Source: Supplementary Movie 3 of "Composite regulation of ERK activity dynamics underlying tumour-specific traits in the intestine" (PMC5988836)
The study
The authors use a fluorescent (FRET) biosensor to follow activity of the kinase ERK in single intestinal epithelial cells, in living mice and in cultured intestinal organoids, and test how upstream receptors and Wnt signalling affect it.

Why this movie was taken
It belongs to the basic description of ERK activity in organoids. The organoid comes from the small intestine of a mouse expressing EKAREV-NLS, a nuclear ERK biosensor. It was kept for 24 h before imaging in medium with Noggin and R-spondin 1 but no EGF. One panel, two-photon microscopy. The golden pseudo-colour shows the FRET/CFP ratio, the index of ERK activity; brighter gold is taken to mean a higher ratio (the colour scale is not shown in the frames). Each frame is a maximum projection of 28 z-sections spanning 108 µm. The printed clock (minutes:seconds) runs from 00:00 to 87:00; about 30 distinct frames suggest roughly 3 min between images. Scale bar 50 µm.

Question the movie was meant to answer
How does ERK activity vary over time and from cell to cell in an organoid cultured without added EGF?

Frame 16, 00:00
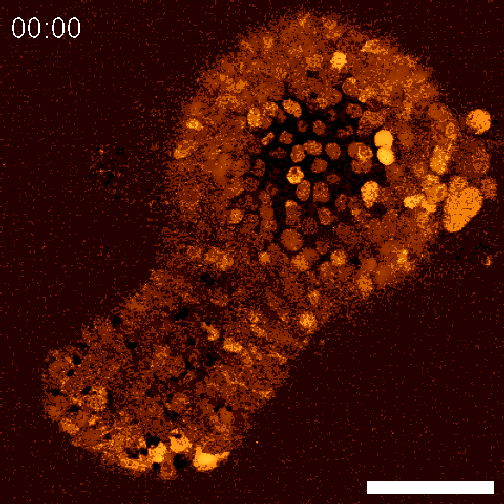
This organoid is a closed, single-layered intestinal epithelium. Its rounded body probably corresponds to the villus-like region, and the blunt outgrowth to a crypt-like bud, where stem and Paneth cells normally reside; no marker here identifies cell types. R-spondin 1 sustains Wnt signalling and Noggin blocks BMP, which together maintain the stem-cell compartment. EGF normally binds EGFR and drives Ras, Raf, MEK and then ERK, but none has been added for 24 h, so receptor-driven ERK activity probably relies on ligands the epithelium makes itself, since Paneth cells secrete EGF and other epithelial cells make HB-EGF and TGFα [PMC8327171], on receptors active without ligand, or on traces left in the culture. Active ERK phosphorylates EKAREV-NLS in the nucleus, changing its conformation and raising FRET/CFP, so each nucleus reports its own cell.

The epithelium is already heterogeneous: most nuclei in the body hold a low to moderate ratio, while a few, including a touching pair, are far higher than their immediate neighbours. Such contrast suggests cell-by-cell control rather than a uniform response to the medium. The bud is mostly low, with strong signal in a few cells at its tip, although overlapping cells in the projection blur single nuclei there. The large bright mass at the body's edge could be extruded or dying cells, whose ratio may not report ERK. One frame cannot separate brief pulses from steadily high activity.

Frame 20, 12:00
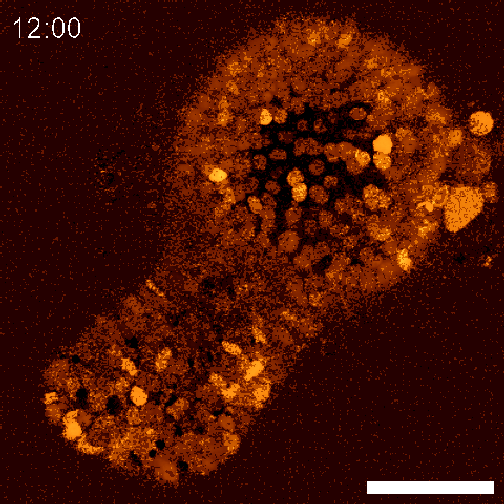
ERK activity proves to be pulsatile in many cells, settling part of the earlier uncertainty. In the body, one nucleus beside the already moderately active central cell rises from low to high within one 3-min step, stays high for about 6 min and is falling by 12:00, while most of its neighbours stay low. The touching pair's lower nucleus weakens by 06:00, returns to its starting level at 09:00 and falls further by 12:00, while the upper one stays high throughout, so a single cell can pulse repeatedly and touching cells need not share timing.

In the bud, the tip cells lose their high ratio over 6–9 min, cells along one flank rise by 09:00, and scattered cells on the other side are newly high at 12:00. Low cells lie between them, so this looks more like separate activations than a travelling wave, though projection overlap limits tracking. With no added EGF, bursts of self-made ligand acting through EGFR are a plausible trigger, and negative feedback and phosphatases probably end each pulse. The mass at the body's edge barely changes, as expected if its ratio is not reporting live signalling.

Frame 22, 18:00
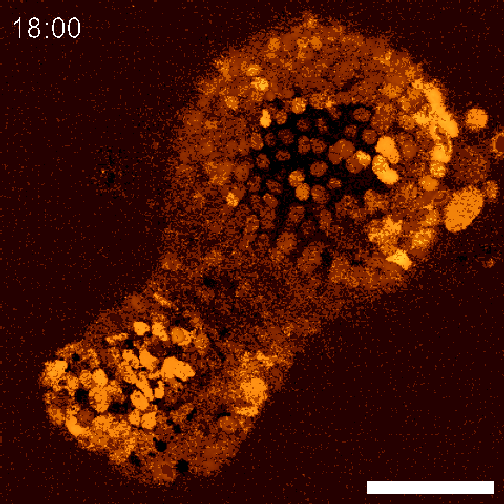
ERK activation becomes regional, as groups of adjacent cells switch on together. At 12:00 the half of the bud on the far side from the active flank held only a few high nuclei. By 15:00 many of their neighbours have risen, and by 18:00 high nuclei form a dense cluster that extends one or two cells closer to the body. The rest of the bud between this cluster and the flank stays mostly low, so the trigger is local. This revises the 12:00 reading: short-range spread between neighbours now looks likely, although 3-min sampling cannot exclude near-simultaneous activation. Shed EGFR ligands acting on adjacent cells could explain it.

In the body, an arc of cells facing the shed material rises by 15:00 and stays high. In human colon organoids, dying cells launch EGFR-dependent ERK waves through their neighbours [PMC9499537], which may apply here, but no death is seen. The touching pair's lower nucleus keeps falling to 15:00 and rises again by 18:00, about 9 min after its last peak, though its lengthened signal may include a second nucleus. Most central nuclei stay low.

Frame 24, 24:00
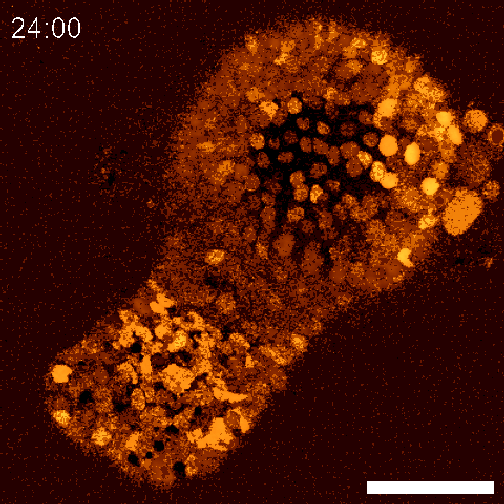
ERK activity in the bud shifts position: many tip-side cells of the 18:00 cluster fall to low or moderate within 6 min, while cells one or two diameters closer to the body switch on. A patch on the opposite flank, nearer the tip than the earlier active group, rises at 21:00 and is strong by 24:00 as that group fades. This fits short-lived activation relayed between neighbours, probably by shed EGFR ligands, with feedback ending each pulse. Some central bud cells stay high throughout, so it is not a clean wave.

In the body, the arc facing the shed material breaks up into separate high nuclei, and a few cells farther inside become newly active. A lone cell at the neck peaks at 21:00 and is already falling at 24:00, showing that isolated pulses occur too.

The touching pair's lower member now resolves into two nuclei, both high at 21:00; the one nearer the upper nucleus partly dims by 24:00 while its partner stays high, so these contacting cells are active together but do not switch off together.

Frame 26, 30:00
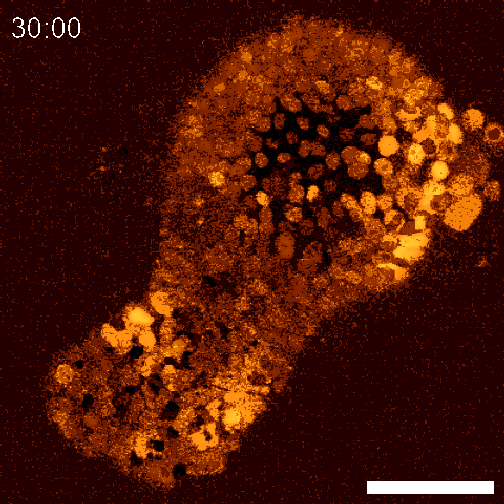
ERK activity in the bud contracts from a broad field to two flank groups. The central cells, which I described as staying high throughout, have now mostly fallen, so they too were in transient, if longer, activation. On the flank nearest the earlier cluster, only a compact group remains high. On the opposite flank, a cell beside the patch reaches a very high ratio at 27:00; by 30:00 its body-side neighbours are high while part of the tip-side patch fades, again consistent with short-range relay.

In the body, cells beside the shed mass activate collectively: the single high cell at that edge dims at 27:00 as neighbours rise moderately, and by 30:00 they form a strong cluster. The arc facing the shed material also regains activity, and high signal over this whole side roughly doubles in one step. At the same 30:00 image the shed mass gains a bright lobe next to these cells, perhaps newly extruded or dying cells whose signals or ligand activate their neighbours, though the two changes are too close in time to order. The lone neck cell has returned to baseline, about 9 min after its peak. The touching pair's upper nucleus stays high while its lower partners decline, so neighbours need not share dynamics.

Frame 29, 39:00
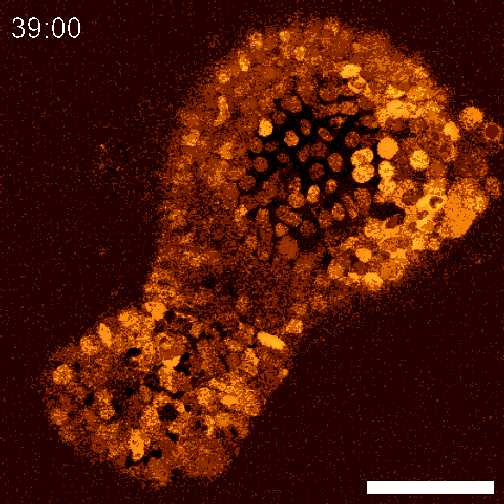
ERK activity along the body's shed-facing side reaches its greatest extent so far: high signal covers about a third of that side at 33:00 and 36:00, four times its starting share, and recedes to under a quarter by 39:00. The cluster beside the shed mass expands by 36:00, then breaks into separate nuclei by 39:00, while the arc gains a group at 33:00 that widens and starts to dim. The shed mass is also larger than before 30:00, so signals from extruded or dying cells remain a plausible but untested trigger.

Deeper in, activation again passes between neighbouring cells. The touching pair's lower nucleus, now resolved, climbs from moderate at 30:00 to high by 36:00. By 39:00 two large nuclei beside it, low until then, are both high within one step, an order that suits local ligand relay. They overlapped earlier, so a division is conceivable but unproven. The pair's upper nucleus has stayed high throughout, which could be sustained ERK activity or a compromised cell. One central nucleus switches on alone at 39:00, so activation does not require a visibly active neighbour.

In the bud, both flank groups fade to moderate, leaving scattered high cells and a newly active one near the neck, as expected if feedback has ended the group pulses.

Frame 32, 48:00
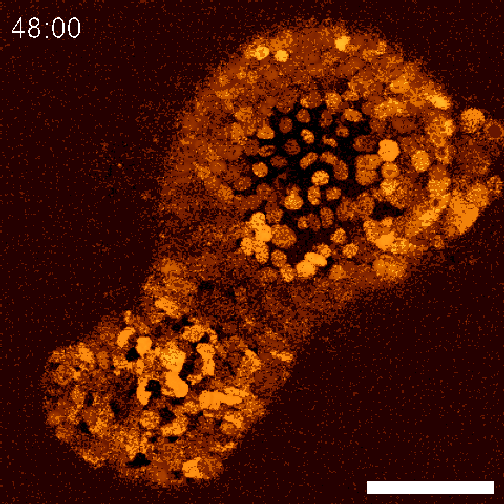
ERK activity now moves into regions of the body that had been quiet. At the neck-facing edge, two separate groups, low or moderate at 42:00, are high by 45:00, and both are still mostly high at 48:00. One large nucleus in the first group has already fallen, so cells that rise together need not switch off together. Many central nuclei rise only moderately, suggesting graded as well as strong activation.

The two large nuclei beside the touching pair stay high through 42:00, when an adjacent elongated nucleus joins them, then drop by 45:00. That again fits local relay with feedback ending each pulse after about 6 min. The lone central nucleus falls within one step. The pair's upper nucleus remains high, with sustained ERK activity or a compromised cell still both possible.

In the bud, a flank patch strengthens by 45:00 and a central cluster by 48:00, so the less clustered state at 39:00 was temporary. Continued renewal without added EGF favours endogenous ligands, probably acting through EGFR.

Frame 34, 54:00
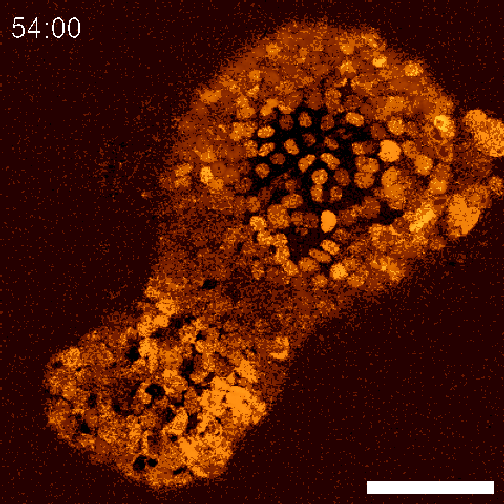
ERK activation in the bud moves outward from its centre and spreads along one flank. The central cluster that was high at 48:00 starts dimming by 51:00 and is mostly moderate by 54:00. Over the same first step, the flank patch expands from a few cells to a broad group reaching the bud's edge, and a second group appears closer to the tip. By 54:00 the two nearly merge, which suggests recruitment of neighbours from more than one starting point rather than a single front. Shed EGFR ligands remain the likely relay. On the opposite flank, cells toward the neck also rise, forming a chain.

In the body, a large bright clump appears within one step beside the smaller shed body at 51:00, and an arc cell facing it becomes very high in the same image, with a second cell farther along this side near the large shed mass; both are weaker by 54:00. Newly shed or dying cells might have prompted this brief response, but neither death nor the order of events is resolved. The neck-facing group of two or three nuclei falls within one step, while the other group declines more slowly, so pulse duration varies even between nearby groups. An inner nucleus becomes strongly active alone at 54:00. The touching pair's upper nucleus is still high, leaving its cause unresolved.

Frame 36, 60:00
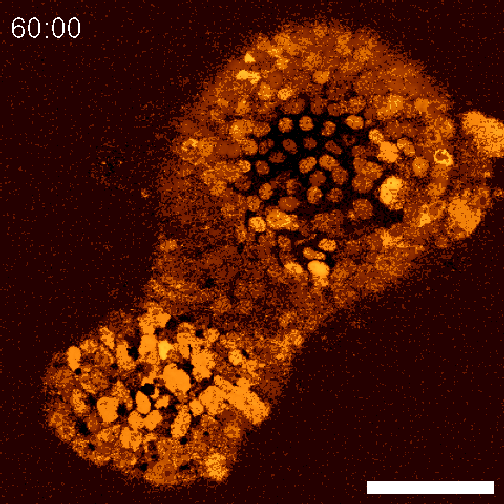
ERK activity fires across much of the bud in the broadest, most synchronous activation so far. At 57:00 the tip-side group has collapsed except for one cell at the edge, the opposite chain has weakened, and only a few central nuclei have risen. By 60:00 dozens of cells, from the centre to the neck side of the opposite flank, are high. A relay may have seeded this from those few cells, but nothing resolves its order, so a shared trigger such as a burst of EGFR ligand is equally possible. The bud's nuclei also look sharper now, so a small shift or contraction may exaggerate the synchrony, but the body shows no matching rise. The flank patch stays high for at least 9 min, longer than most pulses.

In the body, the lone inner nucleus falls by 57:00 as nuclei nearer the neck become high; one stays high at 60:00. A large nucleus below the touching pair's upper member climbs over two steps, supporting recurrent pulsing if it is the same cell.

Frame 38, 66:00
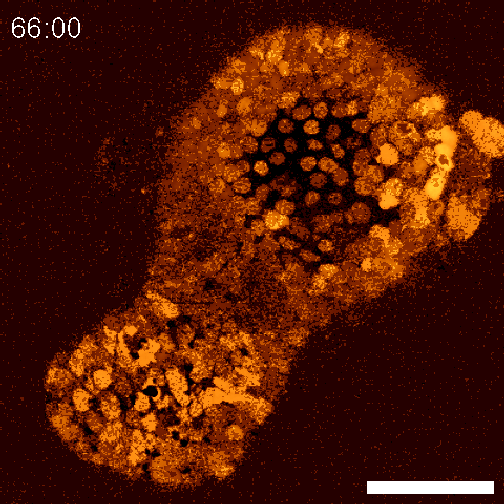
Strong ERK activity spreads through the arc of body cells facing the shed material: high signal there climbs from about a seventh of the arc at 60:00 to nearly half at 66:00. This matches the arc's level around 30:00–33:00, although less of the rest of that side takes part. At 60:00 one ring-shaped cell is high; by 63:00 cells on both sides have risen, and by 66:00 they form a nearly continuous strip, with a separate group just beyond it. Outward spread from one cell favours short-range ligand relay, probably through EGFR. The ring cell could be dying or dividing, but neither is shown. Counting the brief rise at 51:00, this is at least the fourth activation of this arc, supporting a recurring local trigger.

In the bud, the broad activation persists through 63:00, then many central and neck-side cells fall by 66:00, as expected if feedback ends their pulses. Cells near the outer edge rise meanwhile, so activity is redistributed as well as lost. The flank patch narrows but stays high at about 15 min.

In the body, the high neck-facing nucleus fades over two steps. The touching pair's upper member stays high while the large nucleus below it partly declines, so these neighbours remain uncoupled.

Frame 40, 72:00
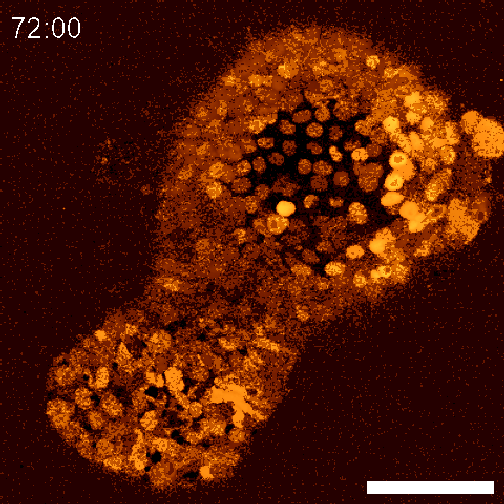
ERK activity in the body now extends inward, away from the shed material, and along the edge toward the neck. At 66:00 the outer strip was high, with two separate high nuclei deeper in. By 69:00 the strip breaks up as cells one or two diameters inward rise, and by 72:00 a curved chain of inner nuclei is high: the share of high signal falls from about a half to a third in the strip and nearly doubles just inside it. This advance of roughly 15–20 µm in 6 min, about 3 µm/min, is somewhat slower than ERK waves spreading from dying cells in human colon organoids at about 4.7 µm/min [PMC9499537]. It suits ligand relay with partial feedback shut-off behind it, although the early inner nuclei may have been independent sources.

On the body's other side, one nucleus climbs over two steps to a very high ratio as its high neighbour declines, possibly a one-cell relay.

In the bud, the broad activation keeps subsiding, leaving scattered high cells. The flank patch shrinks to about half its 60:00 area by 69:00 and regrows by 72:00, so it is not constant; its irregular, non-nuclear outline means overlapping nuclei or luminal debris could contribute, and I trust it less as sustained ERK activity in single cells.

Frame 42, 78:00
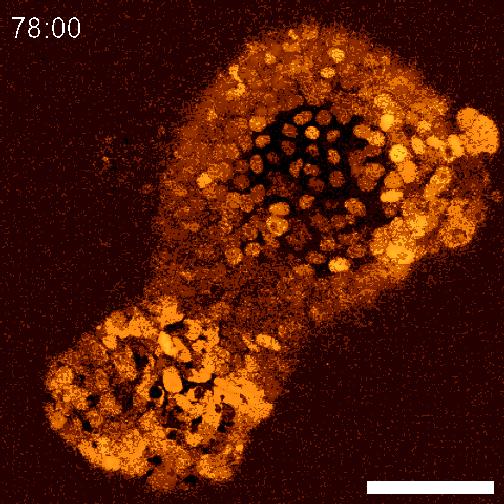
ERK activity surges across the bud again, about 15 min after the broad activation at 60:00–63:00, but this time its build-up is visible. By 75:00 cells between the persistent flank patch and the bud's centre are high, while separate groups switch on at the opposite neck-side edge. By 78:00 these neck-side groups have widened and partly joined, and a tip-side edge group has strengthened, leaving much of the remaining tip moderate. Several starting points, each probably recruiting neighbours through shed EGFR ligand, fit better than one front. A recovery period set by negative feedback could explain the interval, though two surges do not establish a rhythm. The flank patch also expands, so inert debris alone cannot explain it.

In the body, the inward advance stalls but the shed-facing side stays active: the chain breaks up, and two nuclei at its end away from the neck are high at 75:00 but have fallen by 78:00, while cells beside the shed mass toward the neck gather into a strong cluster by 78:00. The very high nucleus on the other side also declines to moderate, while one neck-facing nucleus intensifies and stays high.

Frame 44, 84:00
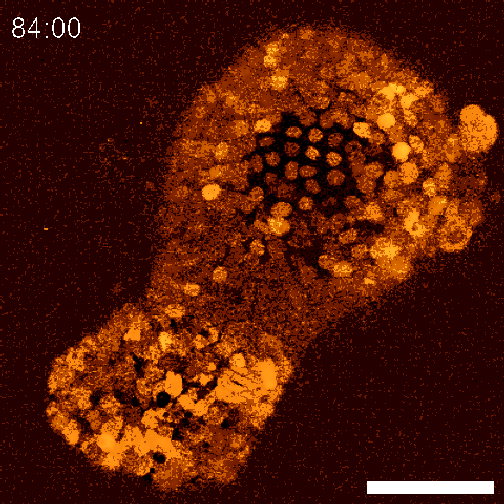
ERK activity in the bud relocates rather than declines: it retreats from the neck side and builds at the tip-side edge and flank, while high signal still covers about a fifth of the bud, as at 78:00. The joined neck-side groups thin out by 81:00 and are mostly scattered cells by 84:00, consistent with feedback shut-off. Meanwhile the tip-side group breaks into separate high cells at 81:00, then becomes a broad cluster reaching inward at 84:00, suggesting renewed local recruitment. The flank patch gains very high signal at the bud's edge by 81:00 and keeps it, while a large nucleus near the bud's centre stays high throughout. Pulse duration therefore still varies among cells in the same bud.

In the body, cells beside the large shed mass dim at 81:00 as the mass itself loses much of its high ratio and shows a dim centre, whereas the upper shed clump stays bright. A fading local stimulus is one possible reading, but the mass may be degrading independently. Farther along that edge, a new group becomes high by 84:00, and on the opposite side one nucleus rises alone from moderate to very high. A few neck cells show moderate activation, too sparse to demonstrate a wave between bud and body.

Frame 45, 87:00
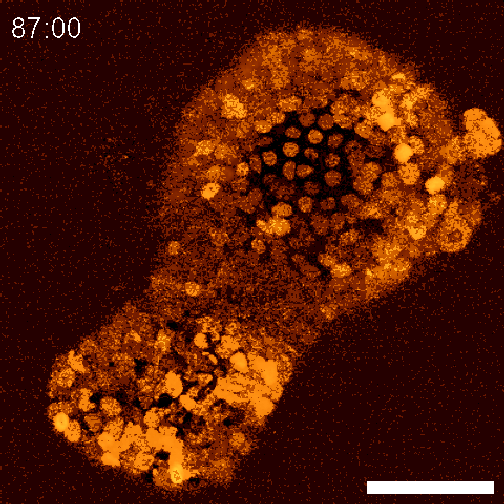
ERK activity in the bud concentrates at the two flank and tip-side sites while its neck-side and inner cells quiet, without falling overall: high signal covers about 22% of the bud, equal to either surge. Most remaining neck-side cells fall, probably through feedback. The tip-side cluster stays high and extends toward the tip, and the flank patch recruits cells along the bud's edge, with a few nearby neck-side cells also rising. That again suits short-range ligand relay, though overlap hides the order. One nucleus at the opposite edge becomes very high without equally active neighbours.

In the body, the nucleus that rose alone at 84:00 is already falling, the new edge group stays high and spreads slightly, and one cell near the shed mass switches on within one step.

Over 87 min without added EGF, cells thus show isolated pulses, clustered activation and persistently high signal above a varied baseline. That baseline also climbs: moderate-or-higher signal grows from about 13% to 43% of the bud and from 15% to 30% of the body, which could be rising ERK activity, a response to imaging, or drift in the ratio through bleaching. The authors attribute pulses to EGFR and steady activity to ErbB2; with no inhibitor here, this movie cannot test that.

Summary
This organoid is a closed epithelium with a rounded, probably villus-like body and a crypt-like bud. Its cells switch ERK on and off without added EGF, so self-made EGFR ligands, shut off by negative feedback, are the likely drivers. At 00:00 most nuclei hold a low to moderate EKAREV ratio, with a few very high. By 12:00 single cells in the body have pulsed, one of them repeatedly. From 15:00 neighbours in the bud activate in clusters that shift position by 24:00 and shrink to the flanks by 30:00. Broad activation crosses the bud at 60:00 and again, more patchily, at 78:00, then relocates to flank and tip-side sites by 87:00 without declining overall. In the body, cells facing the shed material activate repeatedly. Their most extensive episode, at 33:00–36:00, covers about a third of that side; another fills the outer arc at 66:00 and extends inward by 72:00. Central body cells are mostly low to moderate, with a broader moderate rise at 45:00–48:00 and occasional isolated pulses (54:00, 72:00). Moderate-or-higher signal about triples in the bud and doubles in the body over the movie, through rising ERK, imaging stress or ratio drift. A relay between neighbours fits these sequences, but ligand was not observed.

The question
ERK activity varies strongly in time and between cells, showing isolated pulses, clustered activation and persistently high signal over a graded baseline. Pulses often rise within one 3-min step and last about 3–9 min, though some cells stay high much longer. High and low cells sit side by side at 00:00, 24:00 and 87:00. Compare 54:00 with 72:00 for activity shifting from the bud's flank to the body's outer side. The movie's title card calls this lateral propagation. In support, new high signal arises within 10 µm of tissue that was high 3 min earlier more often than chance predicts (about 64% against 38% in the bud, 48% against 17% in the body). Small movements of already active nuclei and regions that fire repeatedly would also produce some of this excess, so it does not prove a relay; about an eighth of new high patches in the bud and a quarter in the body start with no high neighbour. The movie answers clearly that activity is heterogeneous and dynamic, but only partly how. Sampling may miss short pulses, projection overlap prevents reliable tracking in the bud, and there are no traces, cell-type markers or inhibitors. The authors' attribution of pulses to EGFR and sustained activity to ErbB2 is untested here.

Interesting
First, body cells facing the shed material activate at least four times (about 15:00–18:00, 30:00–36:00, briefly at 51:00, and 63:00–72:00). Bright material is added to the shed mass at 30:00, and a bright clump appears beside the arc at 51:00, each in the same image as a rise in nearby cells. In human colon organoids, apoptotic cells launch EGFR-dependent ERK waves [PMC9499537], so dying cells might release ligand here too. I am fairly confident of the recurrence, but not of the cause or order. A caspase reporter, single-cell ablation and an ADAM17 inhibitor, which blocks ligand shedding, would test it.

Second, the bud surges at 60:00 and 78:00 without a matching rise across the body. Its cells may share ligand or be more excitable, with a recovery period between surges. Confidence is low to moderate, since two events do not make a rhythm, activity stays high after the second and movement may exaggerate the first. Longer, faster imaging with a stem- or Paneth-cell marker, with and without EGFR inhibition, would help.

Third, the touching pair's upper nucleus stays high until about 69:00, after which crowding makes it hard to follow, while the lower one falls and recovers by 09:00 and later appears to pulse again. The upper cell could be a distinct type, lack feedback or be damaged; confidence in the cause is low. A non-phosphorylatable biosensor, MEK or ErbB2 inhibition, a death dye and later lineage staining could distinguish these.

